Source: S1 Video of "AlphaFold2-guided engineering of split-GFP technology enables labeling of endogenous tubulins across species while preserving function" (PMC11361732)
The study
The authors compare ways of attaching fluorescent tags to the worm's own α- and β-tubulins, the building blocks of microtubules, and test in C. elegans and mammalian cells how each tag affects tubulin function.

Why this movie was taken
It follows one live C. elegans embryo from the single-cell zygote stage. The genome is edited so that all of the β-tubulin TBB-2 carries full-length GFP at its N-terminus (gfp::tbb-2). The mother was fed tbb-1 RNAi to deplete TBB-1, the only other β-tubulin expressed in early embryos. A companion movie shows a different tag under the same RNAi. There is one panel and one channel, GFP::TBB-2, in inverted grey: darker means more GFP signal. There is no separate DNA or membrane marker. Spinning-disk confocal, shown in the matching figure as an average z-projection; one frame every 30 s for 25 min. The printed clock's 0 min is the onset of prometaphase of the first division. No scale bar in the frames.

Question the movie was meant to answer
How do microtubule structures and the embryo's divisions proceed when TBB-2 carries this tag and TBB-1 is depleted?

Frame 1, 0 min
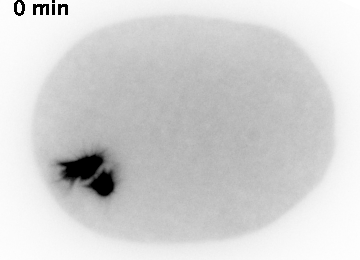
This is a one-cell *C. elegans* embryo, whose microtubules assemble from α/β-tubulin dimers. With TBB-1 depleted, GFP-carrying TBB-2 must supply nearly all the β-tubulin, so the movie tests whether N-terminally tagged protein can do the job alone. Normally, sperm-derived centrosomes nucleate two asters near the future posterior. Their microtubules help bring the pronuclei together and move them to the cell centre, and the asters then build a spindle along the long axis. Cortical dynein later pulls on astral microtubules, shifting the spindle posteriorly for an unequal division.

At prometaphase onset, this zygote can polymerize the tagged tubulin, but its microtubules are crowded into two dense, adjoining masses close to one end, with only short fibres projecting from them. Unassembled GFP::TBB-2 probably accounts for most of the diffuse cytoplasmic signal. The zygote lacks the centred, well-separated asters expected at this stage. Centration has therefore probably failed, plausibly because astral microtubules are too short or too few to move the complex; fine fibres could also be lost in the averaged projection. If so, this end is probably the posterior, where sperm usually enters. Without a DNA marker, I cannot tell whether the maternal chromosomes have joined the paternal set.

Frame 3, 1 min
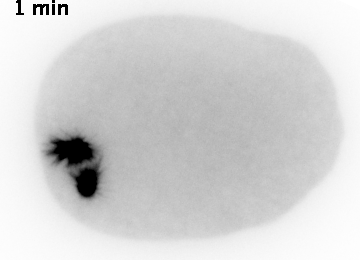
The two microtubule arrays are moving apart and turning across the embryo's long axis. They probably remain linked as the two poles of a small spindle, because the gap between them has widened and now holds fainter fibres. Chromosomes may occupy this gap, but they are unlabelled. The tagged tubulin therefore seems able to support some pole separation.

Positioning is getting worse, however: the pair has drifted closer to the nearby end instead of centring and aligning lengthwise. Its fibres still reach only a short way into the cytoplasm. In other *C. elegans* embryos with short microtubules, such as *zyg-9* mutants, small spindles also form transversely near the posterior, so the same limitation is plausible here. Dynein pulling on fibres that reach the nearby cortex, or cytoplasmic flow, could cause the drift.

The cortex at the opposite, probably anterior, end has dented and bulged, likely through actomyosin contraction. At prometaphase this is too early to call a cytokinetic furrow.

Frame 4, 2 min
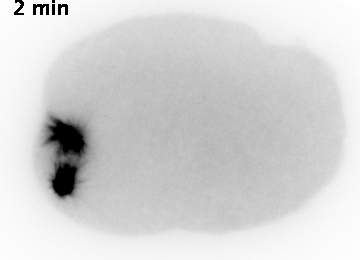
The two poles are now organising a short bipolar spindle, but it lies across the embryo's long axis. They have moved farther apart, by roughly a quarter, and fibres from both now converge on a paler zone between them, where unlabelled chromosomes are probably being captured and aligned. This strengthens the earlier reading of linked poles: the tagged tubulin can build spindle fibres over short distances.

Positioning has not recovered. The whole spindle has shifted closer to the end cortex, and the larger pole's fibres splay toward that cortex while almost none extend far into the cytoplasm. Forces at the nearby cortex could therefore act on this spindle, while long-range centring has little to work through; whether dynein pulling or cytoplasmic flow moved it remains open.

The cortical dent toward the opposite end has sharpened into a notch, and a shallow dent has appeared on the other side near mid-embryo. Both lie far from the spindle, so they probably reflect general actomyosin contractility, perhaps pseudocleavage-like, rather than spindle-directed cytokinesis.

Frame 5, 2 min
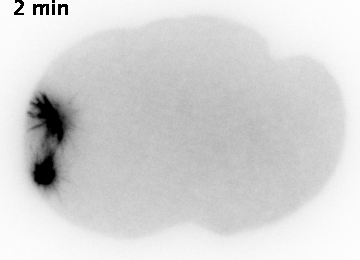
The small transverse spindle is being stretched as it is drawn closer to the end cortex. Its poles have separated by roughly another quarter, and the fibres between them have become longer and sparser. This could be early anaphase or a weak spindle being pulled apart; without a DNA marker I cannot tell. The larger pole has spread into an elongated array with thick bundles splayed to the cortex, while the other stays compact. That asymmetry favours local pulling, probably by cortical dynein, although the end of the embryo has also bulged outward, so flow or cell deformation may contribute.

Fine astral fibres now extend a little farther into the cytoplasm, but still far too short to span the embryo.

Cortical contraction has strengthened: the far notch is deeper, the opposing dent more obvious, and a third, shallow one has appeared. None lies at the spindle's midplane. In other *C. elegans* embryos asters suppress nearby contractility, so the aster-free cortex may be contracting by default.

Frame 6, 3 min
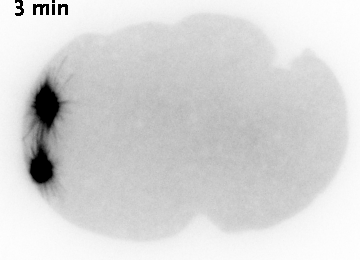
The larger pole has reorganised from a spread, cortex-splayed array into a compact aster, and the two poles have moved about 15% farther apart. The thick bundles that reached the end cortex are gone within one frame interval, so they were probably short-lived, having disassembled, detached or been drawn back into the pole. A change in spindle tilt could exaggerate this in projection. The spread shape was therefore a transient state, which weakens my earlier case for one-sided dynein pulling.

A few distinct fibre bundles still bridge the poles, and sparse astral fibres now radiate from the larger pole in several directions. Spindle elongation with growing asters fits anaphase onset better than before, but chromosome separation remains unseen. The spindle stays transverse against the end cortex.

Far from it, the notch and the mid-embryo dent have deepened, with more shallow folds between the notch and the spindle end. These indentations are offset rather than paired into a ring, so contractility is strengthening without a coherent cytokinetic furrow.

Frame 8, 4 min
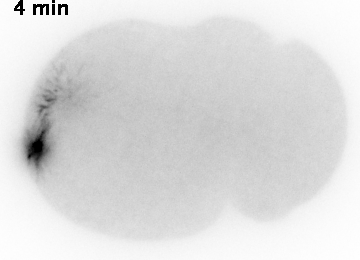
The spindle is breaking down, starting at its larger pole. That compact aster first became patchy, then opened into a loose arc of short bundles along the cortex with finer fibres on its inner side. The other pole shrank but kept a dense core. This resembles the end of mitosis in other *C. elegans* embryos, when pericentriolar material loses its scaffold and cortical pulling tears it apart. Mitotic exit is thus probable, and the larger pole's dispersal revives local dynein pulling as a possibility, although a shift in depth could exaggerate its dimming.

The bridge between the poles briefly condensed into a narrow bundle, perhaps a central spindle, then frayed. Separation stalled and the compact pole moved back toward its partner, so elongation has ended; whether chromosomes separated is unknown.

The far notch narrowed to a slit and then largely relaxed, while the mid-embryo dent shifted away from the spindle. Contractility remains mobile, with no furrow cutting between the poles.

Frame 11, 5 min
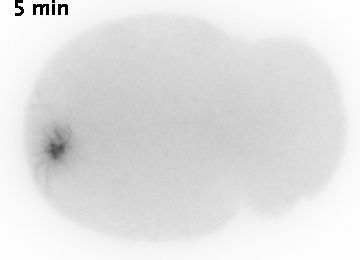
The spindle has finished breaking down, which strengthens the case for mitotic exit. The larger pole's cortical arc was lost first, leaving a faint patch on its inner side that also faded, perhaps a remnant of that centrosome. The compact pole has lost most of its GFP::TBB-2 density and is now a small, loose aster. A focus shift may exaggerate the dimming, but fibres are still resolved.

This surviving aster moved inward, mostly in the last 30 s, as its fibres changed from pointing inward to radiating all around. The bulged end of the embryo drew back at the same time, and about three-quarters of the aster's displacement matches that retreat, so the aster was probably carried along as the end rounded up. Weaker cortical pulling, or microtubules pushing on the membrane, could account for the small extra gap. A few fine fibres now reach the nearby cortex, but none span the embryo.

The mid-embryo dent has vanished, and indentations on the two sides now lie nearly opposite each other, setting off a smaller lobe at the far end. In *zyg-9* embryos, whose small spindle sits at the posterior, cortical flow likewise drives an ectopic furrow far away in the anterior (PMC9799973), so this might be a cytokinetic attempt. It is still shallow and would not separate the poles.

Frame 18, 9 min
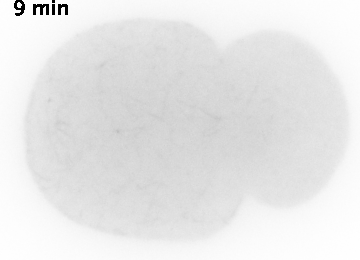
The embryo has probably entered interphase, with its centrosomes no longer acting as strong microtubule organisers. The surviving aster broke within one frame interval into curled fragments, one strand trailing to the end cortex, then shrank to a faint speck. At 8 min that speck, with a few short strands, was still the densest point in the cell; by 9 min it could not be told from the scattered fibres. This repeats the larger pole's fate and fits pericentriolar material being pulled apart as it disassembles. The trailing strand suggests cortical pulling had not ceased. Focus shifts exaggerated some of the fading, but the later sharper frames show no return of a strong aster.

Sparse, fine microtubules now lie scattered through the cytoplasm, mostly without a common focus. Tagged tubulin can therefore still polymerise away from strong asters. No pale, tubulin-excluding nuclei are obvious.

The opposed indentations have deepened only slightly, narrowing the neck by 5–8%, while the far lobe has rounded. Their persistence favours a cytokinetic attempt, but it is slow, and would probably leave both former spindle poles on the same side.

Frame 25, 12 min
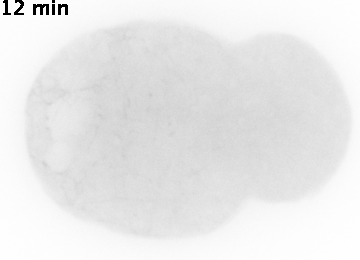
The embryo is rebuilding nuclei at the end where its spindle collapsed, the strongest support yet for interphase. Pale, tubulin-excluding areas emerged faintly at about 9 min, were clear 30 s later and then enlarged into one large and one smaller adjoining body, with possible smaller ones nearby. Growth as nuclei import protein fits this better than static yolk or vacuoles. Several unequal nuclei clustered together suggest that chromosomes scattered or were poorly separated, though without a DNA marker their content is unknown.

Scattered microtubules became most numerous around 10 min, then fell to about a third of that density by 12 min. The embryo's outline stayed equally sharp, so the decline is probably real loss of polymer rather than defocus. Some short strands and puncta border the pale bodies, but no strong asters have returned, and the far lobe has almost no visible fibres.

The cytokinetic attempt has stalled: the neck is about as wide as before, while its sharp notches have opened into shallow saddles, probably as cortical contraction relaxes. Completion would likely have left the far lobe without a nucleus.

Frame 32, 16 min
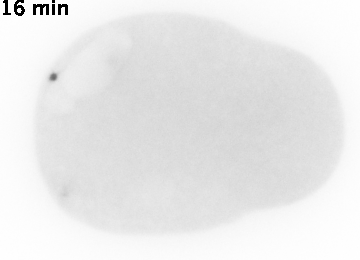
The embryo has probably begun a second mitotic entry without dividing: its centrosomes are becoming active again inside one undivided cell. A fuzzy microtubule focus appeared on the inner side of the nuclear cluster by about 13 min, persisted with varying sharpness, and looks faint at 16 min, perhaps only because it has moved out of focus. On the cortical side, a faint patch became a compact, GFP::TBB-2-dense spot within one frame interval at about 15 min, then enlarged. This fits a centrosome rapidly recruiting γ-tubulin and tubulin, although movement into focus could contribute. A fainter focus lies farther along the end cortex, so more than two centrosomes may be present, as expected after failed cytokinesis. None has long astral fibres.

The scattered microtubules largely vanished by 14 min while the nuclear edges stayed crisp, so mitotic entry probably made them less stable. The nuclei enlarged into at least three adjoining lobes and shifted along the cortex; their edges have since softened, but they still exclude tubulin, so envelope breakdown is not established. A faint pale area on the opposite side may be another nucleus coming into focus.

The neck has widened to a shallow waist, so the cytokinetic attempt has regressed.

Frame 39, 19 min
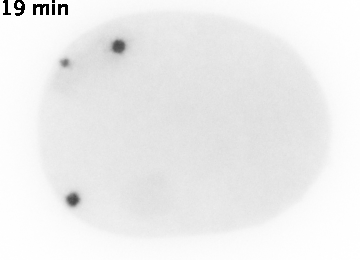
The embryo has entered a second mitosis as one undivided cell, so its cell cycle runs on despite the failed division. The nuclear cluster stopped excluding GFP::TBB-2 between about 17 and 18 min, then became slightly denser than the cytoplasm. This fits nuclear envelope breakdown, with soluble tubulin entering and concentrating in the former nuclear space, as known from other *C. elegans* embryos (PMC11222656).

A separate round nucleus on the opposite side, clear from 16 min, followed the same course slightly later. The embryo therefore holds at least two well-separated sets of nuclei; this one could be an unjoined maternal pronucleus or chromosomes separated in the first mitosis.

Three centrosomes now hold dense tubulin. Two flank the former cluster and might build a spindle across it; the third lies far from them along the end cortex. A fourth may be out of focus, which probably also explains their abrupt brightening and dimming. All have only short fibres, so long-range positioning remains unlikely.

The waist has disappeared, completing furrow regression.

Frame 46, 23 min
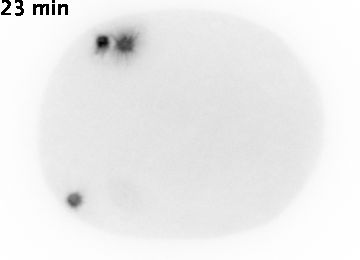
The embryo is trying to build a second spindle beside its former nuclear cluster, but the two poles are collapsing together. From about 21 min, both centrosomes sprouted short fibres, mostly facing each other across the former nuclear space, where unlabelled chromosomes probably lie. The poles had already begun converging; their spacing fell gradually, then by over a third in the last 30 s, to about 40% of its starting value, though tilt in depth could exaggerate that final step. Chromosome capture may be drawing the poles inward, with too few long astral fibres for cortical dynein to hold them apart. The first mitosis began with similarly crowded poles, so collapse may have contributed there too.

The third centrosome makes a telling comparison: it stayed put and grew only a short, sparse fringe. Its core dimmed as it broadened, so its total tubulin held roughly steady rather than falling. Fibre assembly may thus depend on nearby chromosomes, as Ran-GTP or kinetochores would promote; in other work, depleting Ran blocks mitotic spindle assembly in *C. elegans* (PMC11222656). The separate nucleus's faint, tubulin-enriched remnant drifted steadily toward this centrosome, closing about a quarter of the gap, and shrank by at least a third. No fibres are resolved between them, so whether its chromosomes are being captured is open.

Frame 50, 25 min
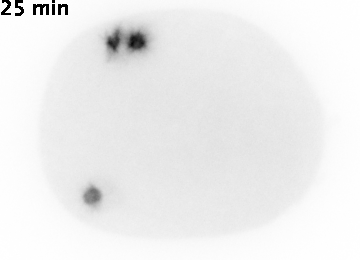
The second spindle has stopped collapsing but does not elongate. Its poles hold their spacing across a persistent pale gap, where unlabelled chromosomes may resist further convergence. The tagged tubulin thus sustains a short, crowded array, with no visible anaphase separation. The pair slides slowly along the cortex, still off-centre. The initially compact pole becomes ragged and notched over the last minute, while its partner grows denser and loses its longer fibres. The ragged pole could be starting to fragment, as poles did at the first mitotic exit, but tilt or focus could contribute.

The third centrosome and the separate nuclear remnant are drawn together until they touch. The centrosome barely moves until about 24 min, then heads inward as the remnant approaches from the other side, and in the last frame the shrunken tubulin-enriched patch lies against it. The two move in opposite directions, so a shared cytoplasmic flow explains this poorly; the centrosome is probably engaging those chromosomes through fibres too fine to resolve.

The cortex stays smooth, so at the movie's end the embryo is one undivided cell with several centrosomes.

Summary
Microtubules grow from centrosomes to build spindles and, through astral fibres, to position them and guide cytokinesis. In this zygote the tagged β-tubulin made dense but short arrays. At 0 min two crowded asters sat near one end, probably the posterior, so centration had probably failed. By 2 min they formed a small bipolar spindle across the long axis, pressed against the end cortex. The poles separated until about 3 min, then broke apart, and by about 9 min no focus stood out. Opposed indentations formed far from the spindle by 5 min, never closed and had vanished by 19 min.

Several unequal nuclei reformed from about 9 min. Centrosomes became dense again around 15 min, and the nuclei stopped excluding tubulin at about 17–19 min, fitting a second mitosis in one undivided cell. Two poles built a short spindle that partly collapsed by 23 min, while a third centrosome and a separate nuclear remnant drew together by 25 min. There was no division.

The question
The movie answers the descriptive question fairly clearly for one embryo: microtubules assemble but stay short, the first spindle is transverse and off-centre (0–2 min), cytokinesis fails (5–16 min), and the second mitosis has extra poles and is unproductive (25 min). The companion embryo, with the GFP11-i tag on TBB-2 under the same RNAi, builds long asters and a lengthwise spindle, cleaves by about 4–5 min and is dividing again by about 20 min. Embryos lacking TBB-1 altogether are about 97% viable when TBB-2 is untagged (PMC13455592). The full-length N-terminal GFP therefore probably impairs TBB-2, by weakening its function or lowering its amount; this movie cannot separate these. It includes no tagged embryo without RNAi and cannot measure depletion, and each tag is seen in one embryo. Chromosome segregation is unseen, the outcome after 25 min is unknown, and faint fibres may be missed by averaging or focus.

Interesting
1. The isolated third centrosome keeps its tubulin but grows only a short fringe, while the two beside the former nuclear cluster sprout clear fibres. Chromosomes may promote assembly when tubulin is compromised. Confidence is moderate to low, since focus varies. Test: add histone and EBP-2 markers and perturb Ran or kinetochores.

2. The second mitosis lasts at least 6.5 min after probable envelope breakdown without clear exit, whereas the first spindle began breaking up at 3–4 min on the prometaphase clock, and both cells of the companion embryo elongate their spindles within about 3 min of breakdown. Unattached chromosomes may hold the spindle checkpoint on. Confidence is moderate for the delay, low for its cause; the late ragged pole might mark exit beginning. Test: time anaphase with a histone marker, with and without MDF-1 or MDF-2.

3. The cortex contracts strongly far from the spindle, forming mobile dents and then a regressing constriction. Lack of long asters may leave the distant cortex uninhibited; in *zyg-9* embryos, with a similar small posterior spindle, enhanced cortical flow drives an ectopic anterior furrow (PMC9799973). I am confident of the contraction, less of its cause. Test: image NMY-2 and anillin with PAR-2, and compare *zyg-9* embryos.

